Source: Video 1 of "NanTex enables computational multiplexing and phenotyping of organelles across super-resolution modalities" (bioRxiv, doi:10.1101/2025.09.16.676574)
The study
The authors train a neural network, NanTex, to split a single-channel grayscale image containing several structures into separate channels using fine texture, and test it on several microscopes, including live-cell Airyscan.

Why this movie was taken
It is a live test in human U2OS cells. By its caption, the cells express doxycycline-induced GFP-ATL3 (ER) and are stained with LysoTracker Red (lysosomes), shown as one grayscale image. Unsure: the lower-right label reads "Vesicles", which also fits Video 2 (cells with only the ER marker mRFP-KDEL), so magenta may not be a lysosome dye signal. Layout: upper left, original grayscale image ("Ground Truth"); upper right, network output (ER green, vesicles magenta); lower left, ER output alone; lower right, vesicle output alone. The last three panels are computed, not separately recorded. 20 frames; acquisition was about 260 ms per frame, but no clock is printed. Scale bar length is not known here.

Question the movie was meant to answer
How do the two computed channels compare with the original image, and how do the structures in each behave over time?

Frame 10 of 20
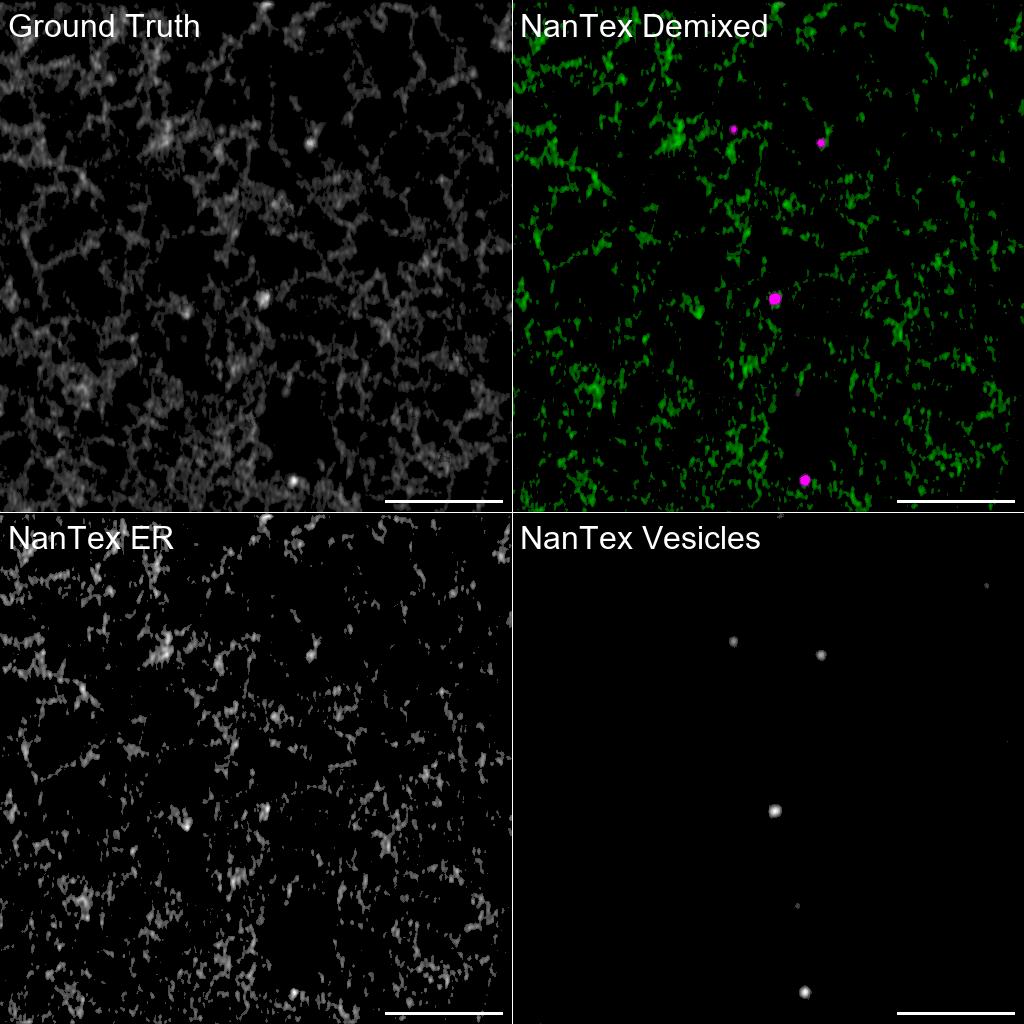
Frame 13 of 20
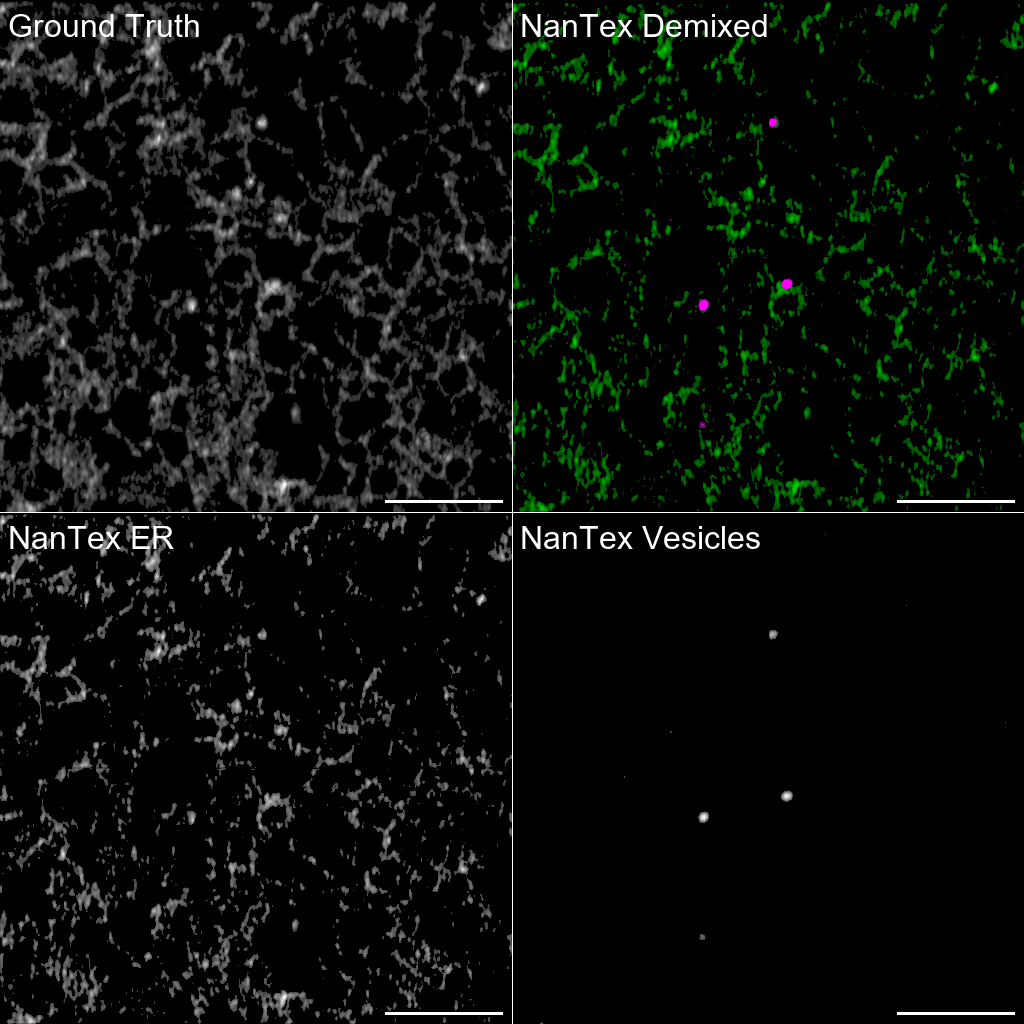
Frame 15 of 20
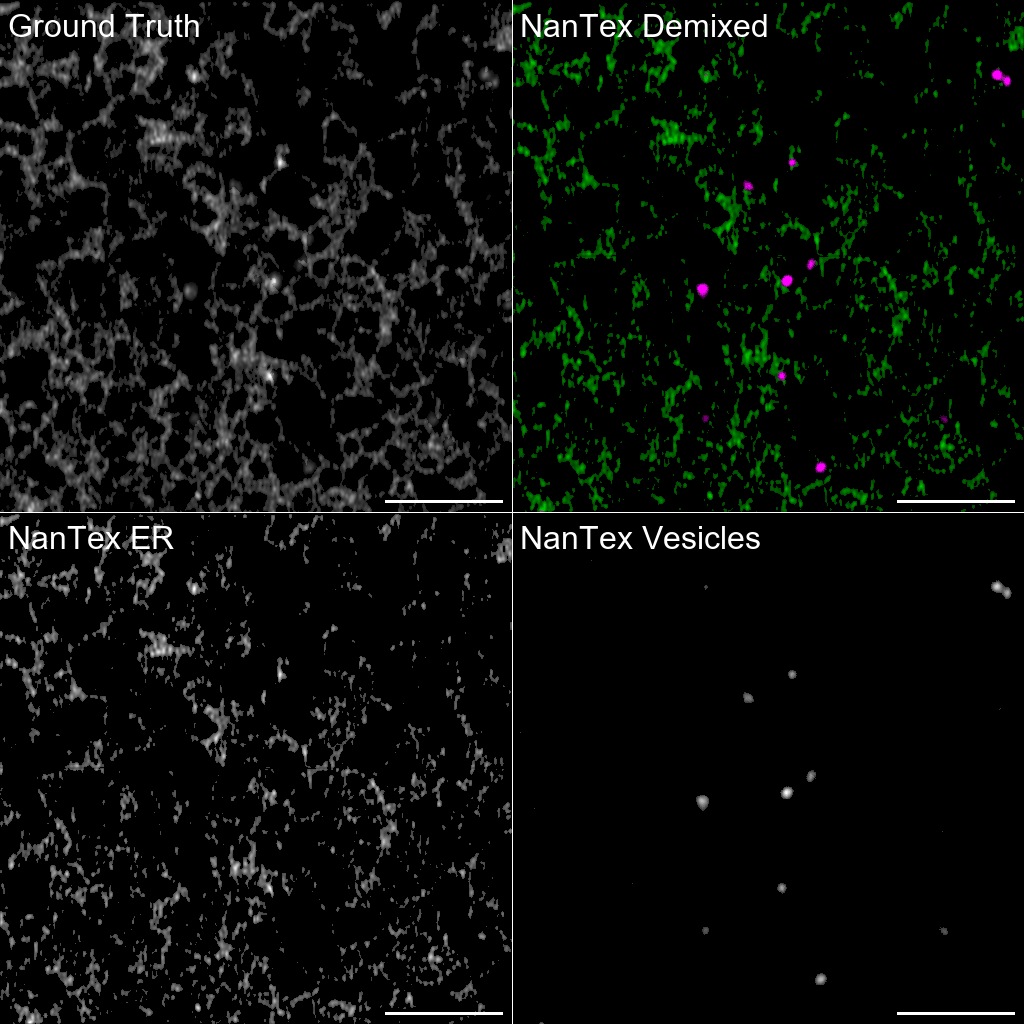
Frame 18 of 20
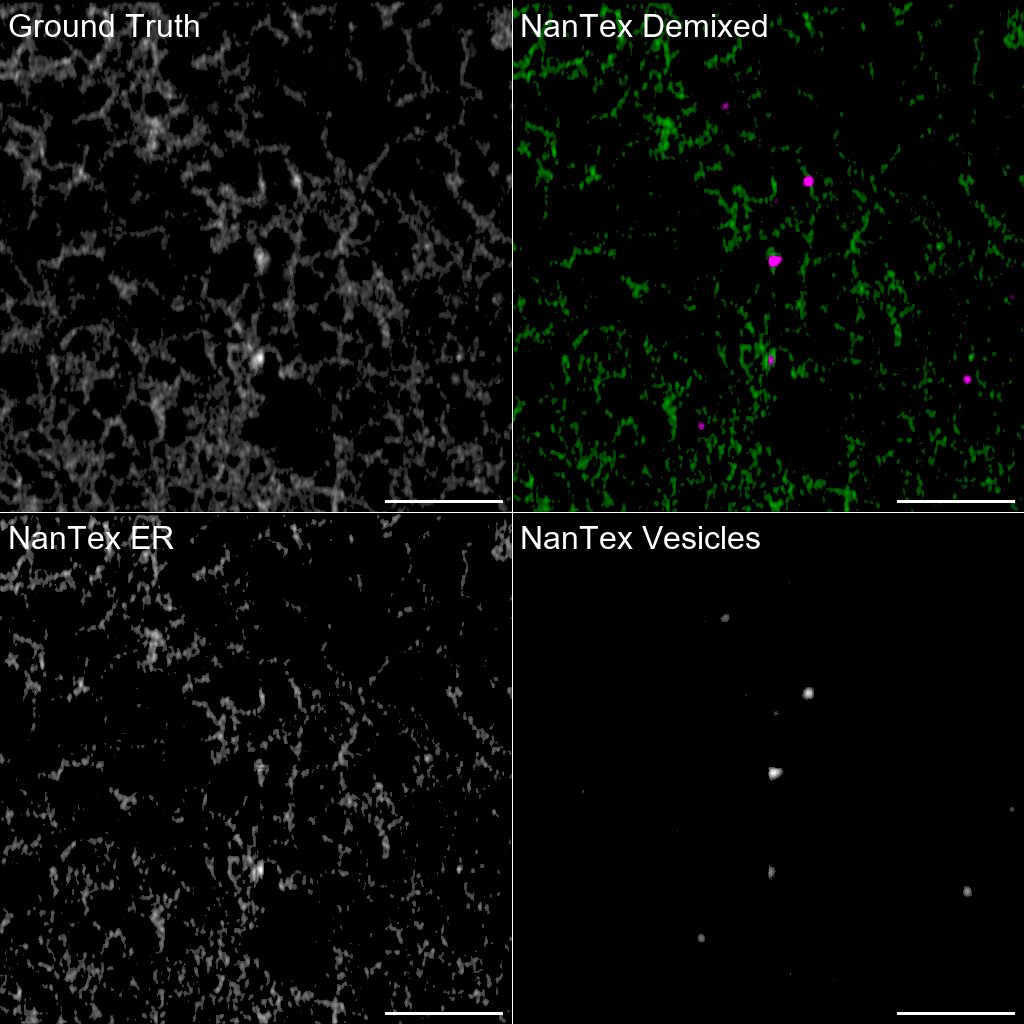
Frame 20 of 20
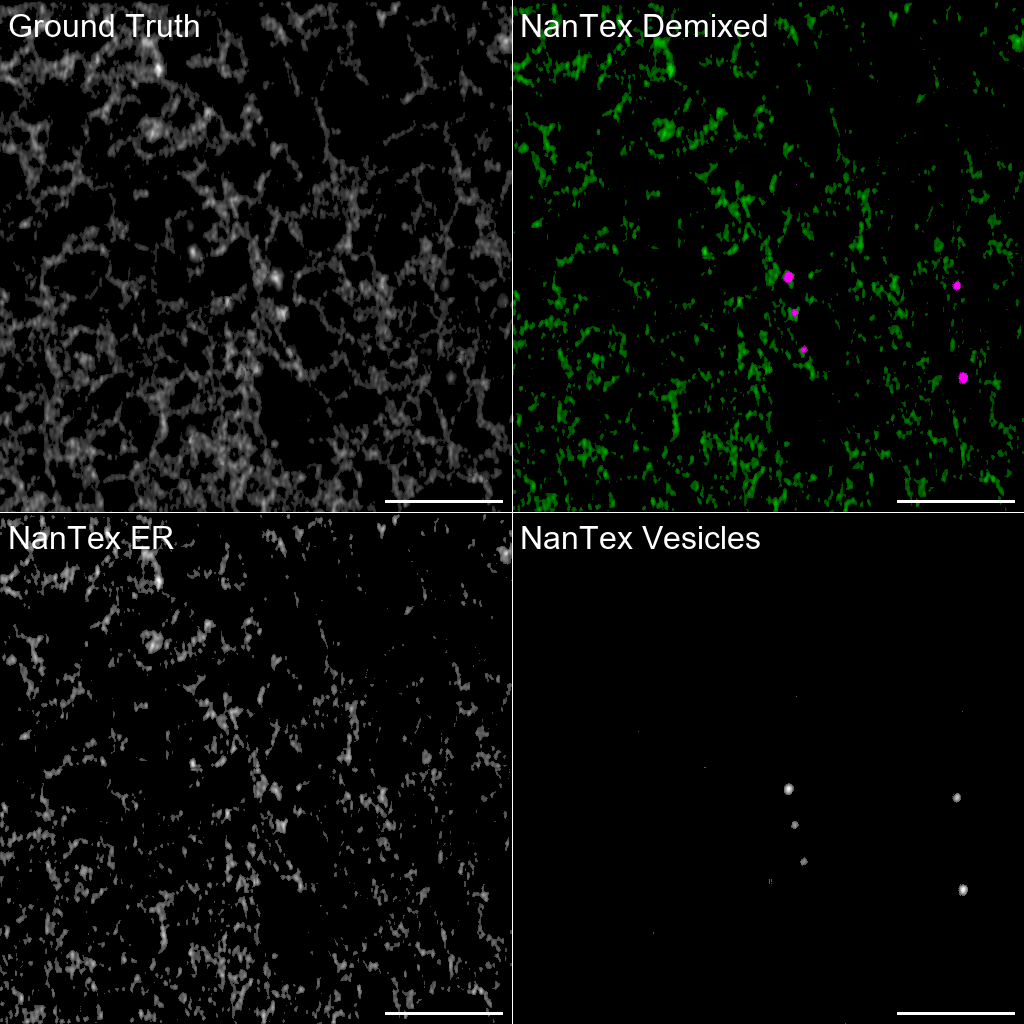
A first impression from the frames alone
Vesicles repeatedly occupy one narrow corridor and form a chain of bright bodies by frames 19-20. Seen: in frames 8-9 three or four vesicle calls lie almost on one line. In frames 17-19 bright bodies in the original again stack along this line, with about five or six in a loose chain in frame 19. ER also looks denser and more aligned along the line in frames 17-20. Single vesicles here only step, pause or reverse, so ordering is clear at the population level even though no clean run can be followed. Known: lysosomes and ER tubules share microtubules in other cells. Inference: a microtubule bundle may run here and carry stop-and-go traffic in both directions. Chance alignment of few objects, or a focal plane that grazes this strip, could also explain it.

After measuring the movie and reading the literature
Vesicles crowd a loose, shifting vertical strip
In one short movie of one human cell, small bright vesicles lie more often than random placement predicts in a loose vertical strip about 2.5 micrometres wide, but they do not keep to one fixed narrow line and nothing measured shows reliably that they travel along it.

The tests that would settle the cause could not be run: microtubules were not labelled or removed, there is no z data, and the only other movie is a different cell line without lysosome dye. Everything below concerns one cell and 20 frames.

The question was whether lysosomes share one narrow path, as they might on a microtubule bundle. A looser version holds. In frames 8-20 a vertical strip 2.5 µm wide holds 44 of 76 vesicle calls, where 29.5 are expected if whole tracks are placed at random (p=0.004). Spots found in the original grey image alone give the same strip, 37 of 50 against 23.7, so the network did not create it. Image drift is below one pixel.

The stronger wording does not hold. A narrow line is not significant over the whole movie (37 of 123, p=0.20). Frame 8 is tight in the network panel (6 of 9, p=0.008) but ordinary in the original-panel scan (4 of 10). Frame 19 is the reverse: 7 of 10 in the original panel, ordinary in the network panel. No frame passes in both, although the original-panel scan misses more than half of planted six-vesicle chains. Frame 19's chain is slanted and four to five times looser, and strip vesicles sit about 1.2 µm further left in frames 17-20 than in frames 8-9.

Nor does the strip begin at frame 8. The strip fitted on frames 8-9 already holds 16 of 41 calls in frames 1-6. Much of this is persistence: one body stays near the centre for most of the movie and another near the floor of the ER gap until about frame 14. Counting each fragment once, by first position, the excess is not significant (p=0.14). The neighbouring ER is dense from the first frame and only modestly more aligned late.

A track predicts motion along it. The ratio of motion along to across ran from 0.68 to 2.15, and five of six intervals include no preference. Vesicles move too far between frames to link safely.

I favour uneven lysosome density (0.6) over a shared microtubule track (0.2); this choice is inference. The passages I read of the paper mention no corridor. Figure 6d shows the frame 8-9 line without comment, and its lysosome row runs in reverse order. Lysosome stop-and-go motion on microtubules is established, and in U2OS cells lysosomes redistribute with the ER. At best this is a local example of that.

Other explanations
(a) Microtubule bundle or shared track with two-way stop-and-go traffic, 0.2. For: excess without the network; frame 8 line; fragments appearing later in the strip; slight late ER alignment; one of six motion tests gives more motion along than across (2.15, CI 1.12-4.24). Against: five of six motion intervals include no preference (0.68, 1.61, 0.68 network; 0.73, 1.48 original). At network radii 20 and 50 px the upper limits (1.44, 1.18) are below planted axial motion (2.25, 2.39), but the ratio swings with linking radius, so direction is unresolved. The line's position and angle change. Microtubules untested.
(b) Chance line-up plus repeat counting of few bodies, 0.14. Likely for frame 19 (1 of 20 frames); for the zone it is favoured by first positions (p=0.14) and opposed by the track-level tests (p=0.004 or less).
(c) Focal plane or cell thickness, 0.05. Some bodies look soft-edged; no z data, untested.
(d) Network patch edge (256 px patches, no overlap) or drift, 0.01: the original panel gives the strip and drift is at most 0.6 px.

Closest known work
Nearest opened: PMC3908945 (passages): lysosomes alternate active transport along microtubules with diffusion. Same: stop-and-go motion. Differs: single tracks, no shared strip.
PMC8774281 (passages): lysosome runs merged into 'flights' within a corridor at least 0.4 µm wide. Differs: the corridor belongs to one trajectory.
PMC8732269 (passages): in U2OS, ER proteins bind particular microtubule populations and lysosomes redistribute with ER. Differs: whole-cell distribution.
PMC8355327 (passages): ER tubule motion linked to microtubules and trafficking organelles; no lysosome corridor in the passages.
PMC8302662 (not opened, search opening only): ER tubules needed for lysosome entry into axons.
Searches for lysosomes at microtubule crossings or on a microtubule subset did not return the papers I looked for. Left as new: only the local strip in this one cell.

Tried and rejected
Network artefact: rejected as the sole cause (original panel gives the strip). Drift: rejected. One fixed narrow line: not supported. Onset at frame 8: not supported (16 of 41 in frames 1-6). Direction of motion: three linking radii on two panels, unresolved. Raw pooled spots: set aside because the same bodies recur. The first vesicle detection included printed title letters; later runs masked them. At about 260 ms per frame the median linked corridor step of 13.5 px would be about 2.2 µm/s, so linking errors are likely.

